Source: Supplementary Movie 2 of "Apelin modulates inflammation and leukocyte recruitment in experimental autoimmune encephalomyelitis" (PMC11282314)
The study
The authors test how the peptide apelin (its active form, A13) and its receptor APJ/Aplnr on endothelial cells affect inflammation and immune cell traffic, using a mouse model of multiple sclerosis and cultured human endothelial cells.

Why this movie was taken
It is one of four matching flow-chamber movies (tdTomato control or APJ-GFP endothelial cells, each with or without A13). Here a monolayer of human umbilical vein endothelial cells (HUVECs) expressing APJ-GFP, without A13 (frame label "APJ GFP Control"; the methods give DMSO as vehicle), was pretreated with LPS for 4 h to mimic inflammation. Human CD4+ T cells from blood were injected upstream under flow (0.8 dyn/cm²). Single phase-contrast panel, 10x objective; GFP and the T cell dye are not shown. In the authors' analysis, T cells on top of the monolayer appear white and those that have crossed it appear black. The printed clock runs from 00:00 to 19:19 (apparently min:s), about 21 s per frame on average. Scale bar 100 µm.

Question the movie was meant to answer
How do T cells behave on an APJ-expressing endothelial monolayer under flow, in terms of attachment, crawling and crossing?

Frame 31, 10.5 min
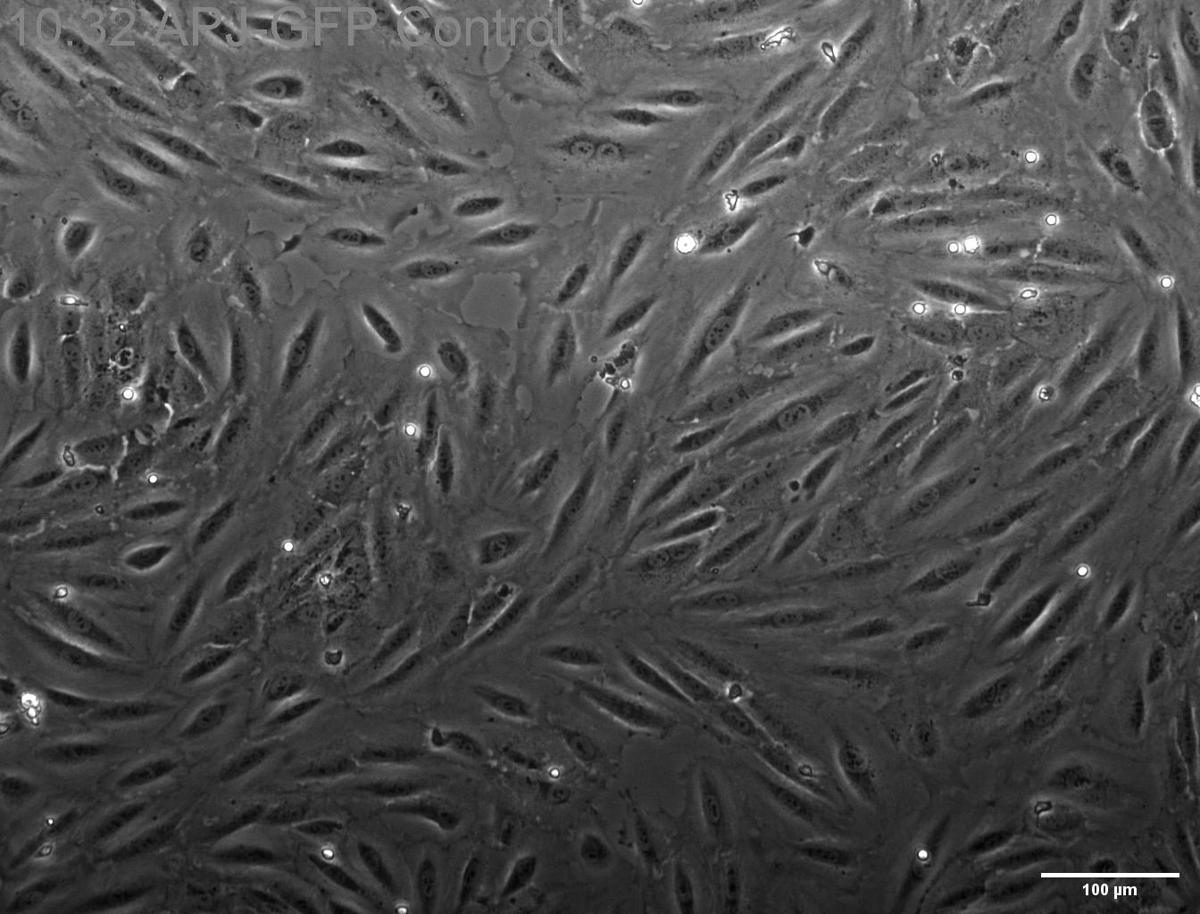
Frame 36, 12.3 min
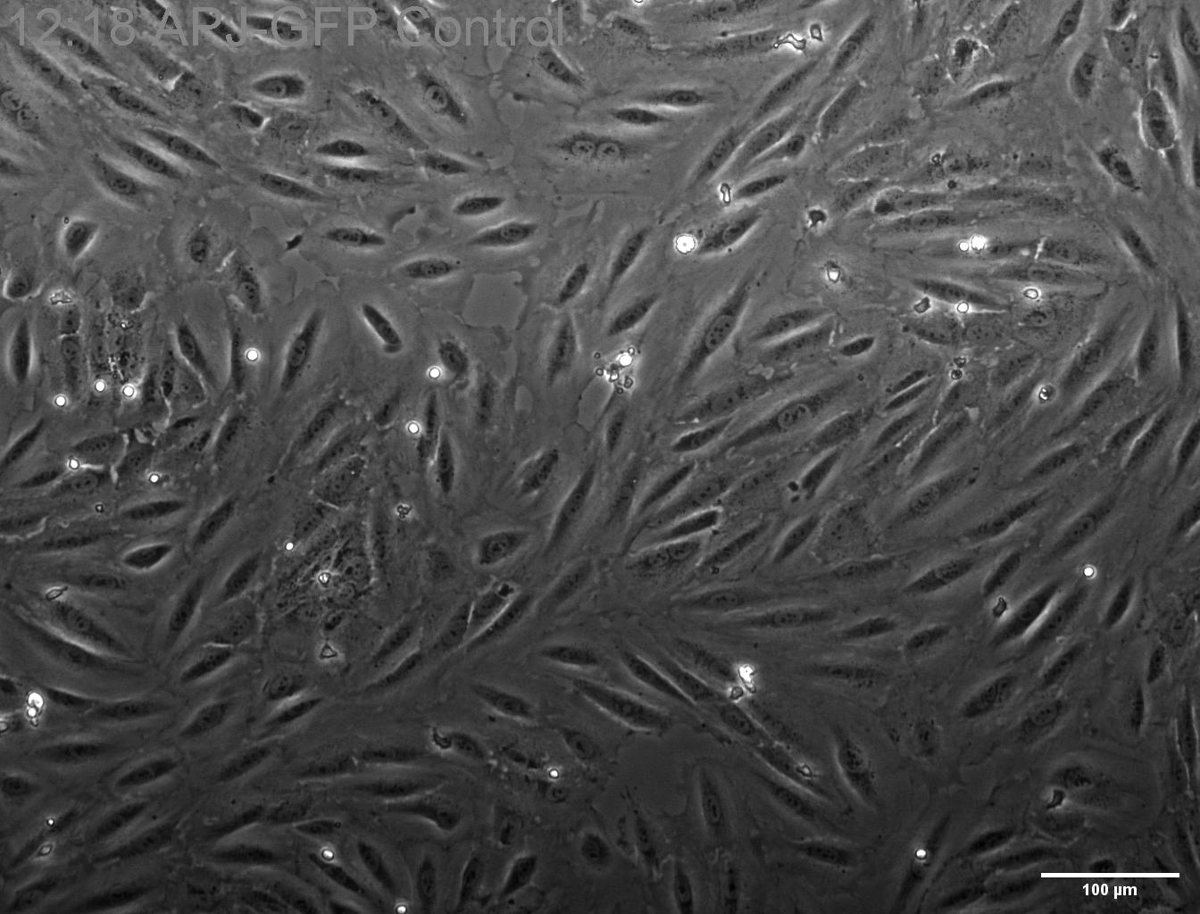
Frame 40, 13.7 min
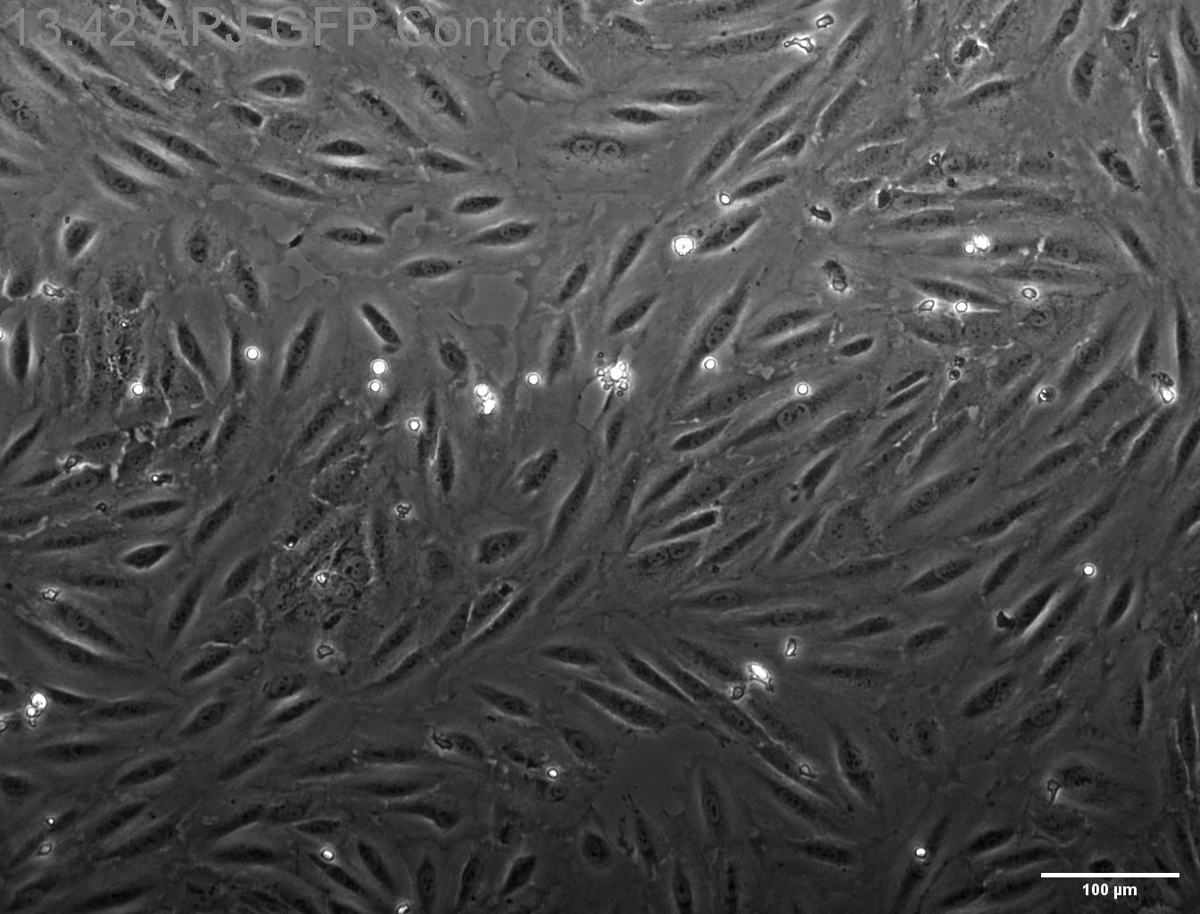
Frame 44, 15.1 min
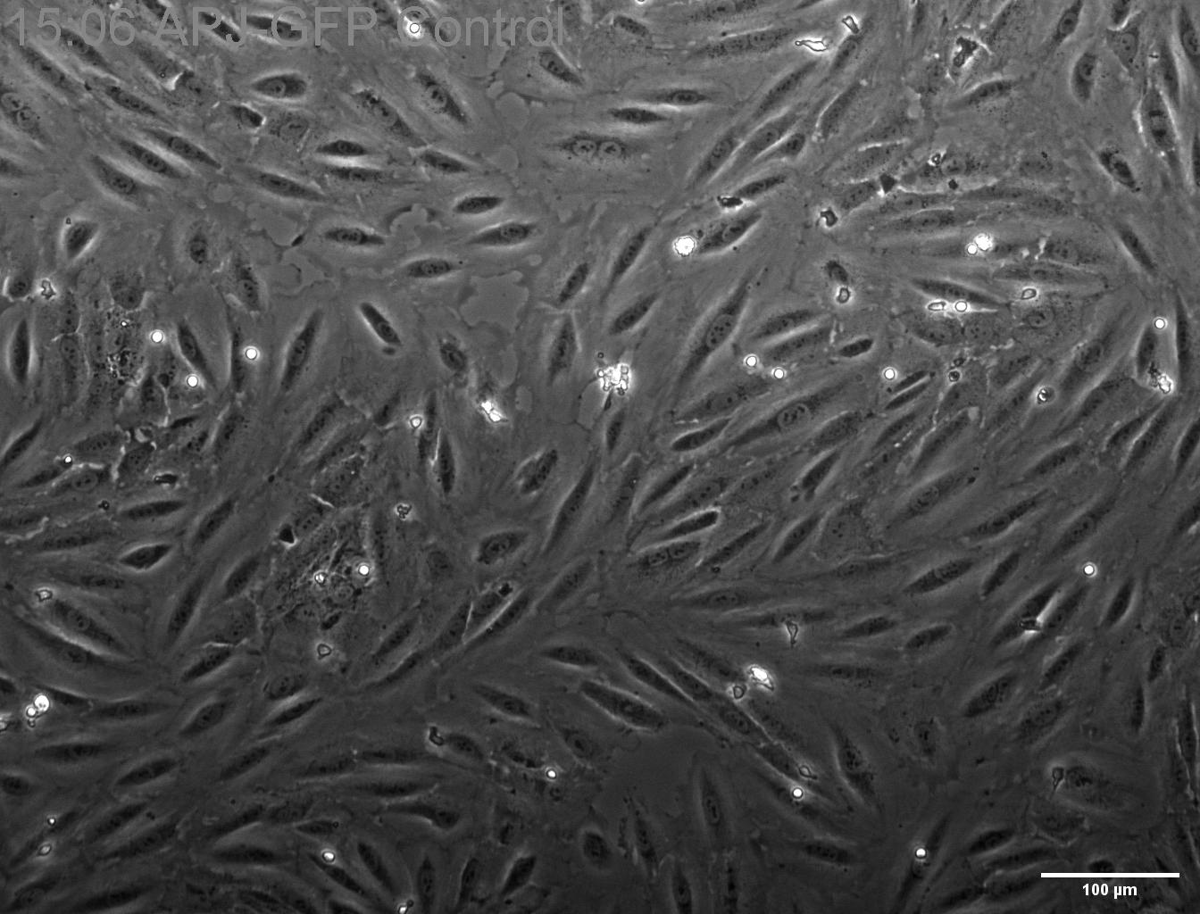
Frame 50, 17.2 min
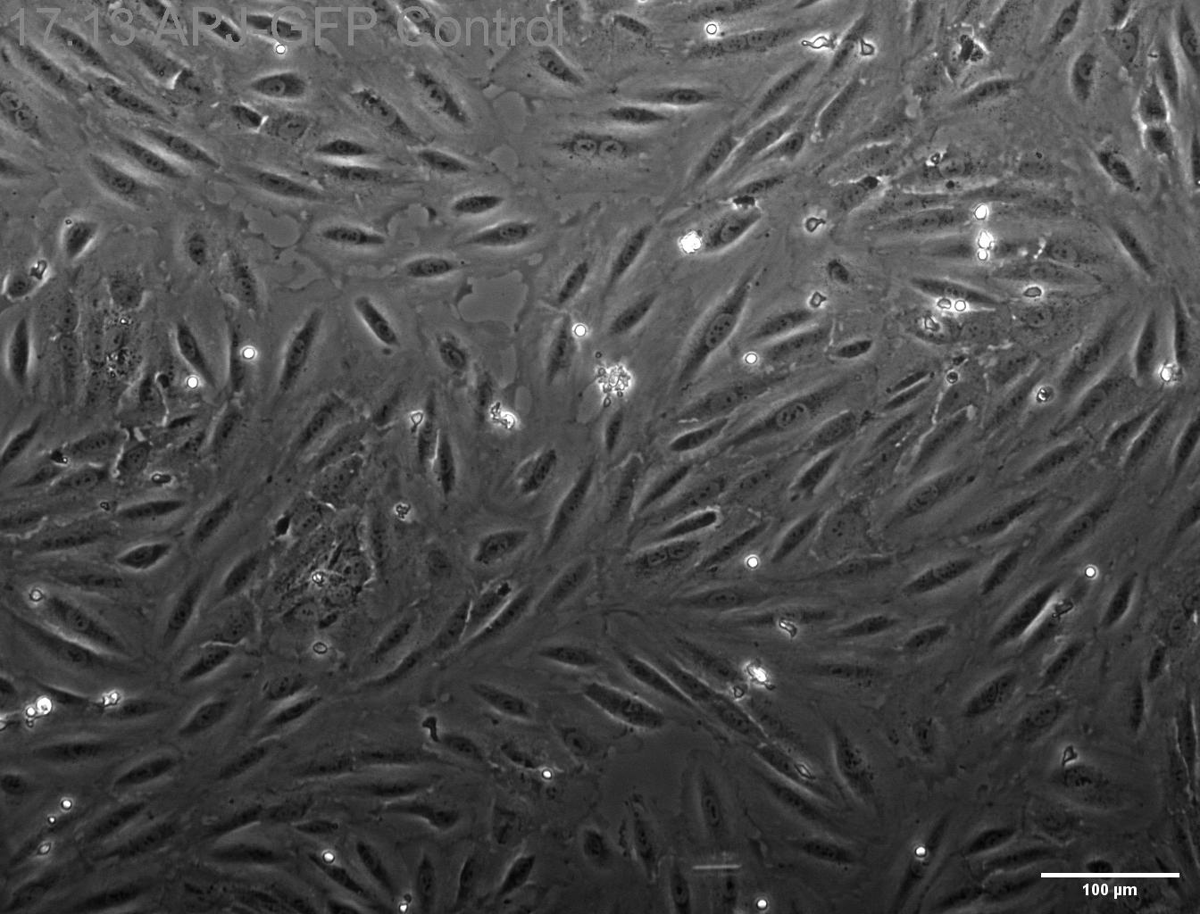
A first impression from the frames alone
Two separate crawlers reverse from downstream to upstream at nearly the same time. Seen: from about 9.8 to 15.1 min both cells drift slowly downstream (about 20 to 25 µm in total). Between about 15.1 and 15.8 min both stop, then both travel back upstream, one about 25 µm and the other almost 20 µm by 19.3 min. They are roughly 55 µm apart, and neighbouring HUVEC nuclei stay put, so stage drift is not the cause. The notes record the upstream crawling but not that it is a shared turn after a long downstream phase. Inference: a common cue (a local flow change, an endothelial signal, a chemokine gradient, or a delayed switch to LFA-1-driven upstream crawling) may have acted on both. With only two cells, chance is a real alternative.

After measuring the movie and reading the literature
Neighbouring T cells turn upstream within a minute
In one of four movies, two neighbouring immune cells on a blood-vessel cell layer, and probably a third, changed from drifting with the flow to crawling against it within about a minute of each other; equally good matches occur in about 4 in 100 pairs of far-apart cells, so chance cannot be ruled out and no cause was tested.

First, what cannot be settled: this is one event in one of four movies, in two cells plus a less certain third. No pump record, chemokine, calcium or integrin readout exists, so the cause is untested.

What is seen is sound. Two flattened T cells just downstream of the bright clump drifted with the flow and then crawled back. The lower cell (B) turned at 14.75-15.1 min and the upper (A) at 15.45-15.8 min; by 19.3 min they were 25-30 and 14-18 µm upstream. Nearby endothelium moved at most 2.4 µm, so this is not drift.

Three details change the picture. A follows B by about 0.7 min, and had nearly stopped advancing at 13 min. A dark neighbour, about 50 µm from A, also peaked at 15.1 min, with a poorer track. And at 5-8 min the same pair moved in opposite directions, B reversing once already.

A flow change is unlikely: round cells kept hopping downstream, and 13 of 16 tracks spanning the window did not make this turn. A local cue is harder to judge. In its favour, the three that turned are neighbours, and other near pairs in this movie also lean positive (mean r 0.38, n=10, against -0.05 for 176 far pairs), although one of these pairs may be a double count and several share cells. Against it, near pairs in Movies 1 and 3 average about zero. When a lag of up to three frames is allowed, a match as good as these cells' is found in 31 of 736 far pairs (4%) and 1 of 31 other near pairs; at the 0.90 level it is 15% against 19%. So the match is uncommon but not exceptional, and it was picked after the fact. No close same-sense turn pair was found in the 3 partner movies, a weak negative because the detector also missed B.

The paper measures adhesion, crawling distance and crossing route (Fig. 5f-h); I found no direction or turning in its text, Supplementary Fig. 17 or the reviewer file passages. Nearest is PMC6527389: CD4 T cells on activated HUVECs crawl upstream, then randomly. Single reversals are therefore expected.

I conclude that the near-coincident turn is real, with a lag and a probable third cell added. Chance among ordinary crawlers is the best reading (about 65%); a local cue remains possible (about 26%). The original 5 s recordings at three positions would test it.

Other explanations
1. Local shared cue (endothelial signal, border geometry, chemokine patch), about 26%. For: three neighbours, rest of field not; near-pair mean 0.38-0.45 in this movie. Against: Movies 1 and 3 near pairs average -0.11 and -0.03 or 0.07 and 0.18; strong matches are no commoner among other near pairs (6 of 31) than far ones (111 of 736); endothelial patches moved 0-2.4 µm with no step at the turn. Cause untested.
2. Flow change or pump pause, about 4%. Against: round-cell hops are nearly all downstream, all positive from frame 47 (automatic, some false matches before frame 41); 13 of 16 spanning tracks do not make this turn. Dark cell C may have crossed, by the authors' criterion, and been shielded, yet turned. No pump record available.
3. Delayed switch to LFA-1-driven upstream crawling, about 4%. For: upstream crawling on ICAM-1 is established. Against: published cells go upstream first, then random; B had already gone upstream at 4-8 min. No integrin test here.
4. Drift or tracking artefact, about 1%. Against: two trackers agree and local endothelium moves far less.

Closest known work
Nearest: PMC6527389 (opened by passages): CD4 T cells on TNF-activated HUVECs under left-to-right flow crawl upstream first, then become random. Same: cell type, substrate, both directions. Differs: population index, no timing of neighbours' reversals, TNF rather than LPS. Left as new: only one near-coincident downstream-to-upstream turn of 2 (probably 3) neighbours, not shown to exceed chance.
- PMC10503216 (opened): neutrophils on HUVECs, 50% against and 50% with flow. Same: both directions, similar set-up. Differs: neutrophils, no neighbour timing in the passages read.
- PMC10651737 (opened): review of upstream migration. Same: mechanism. Differs: passages read do not mention coordinated turns.
- PMC3110194 (not opened, abstract opening): zigzag crawling without cues; no flow.

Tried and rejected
- A check tracked the wrong object for B (bad start); corrected in checks.
- The first automatic tracker picked up endothelial texture, especially in Movie 3; its counts are not used.
- Streaks as a flow gauge: almost none after frame 31, so uninformative; round-cell hops used instead.
- Turn rates between movies are lower bounds because tracks break; not used to compare treatments. The detector flagged A and C but missed B.
- A high velocity match as proof of coupling: rejected, since 15% of far pairs reach 0.90 when a lag is allowed.
- The black/white state of A flips, so A was not assigned above or below the sheet.
- My first version called the shared cue not supported at 17%; checks gave mixed results, so it is now "cannot tell", 26%.
- A check printed nothing, checks failed; redone.

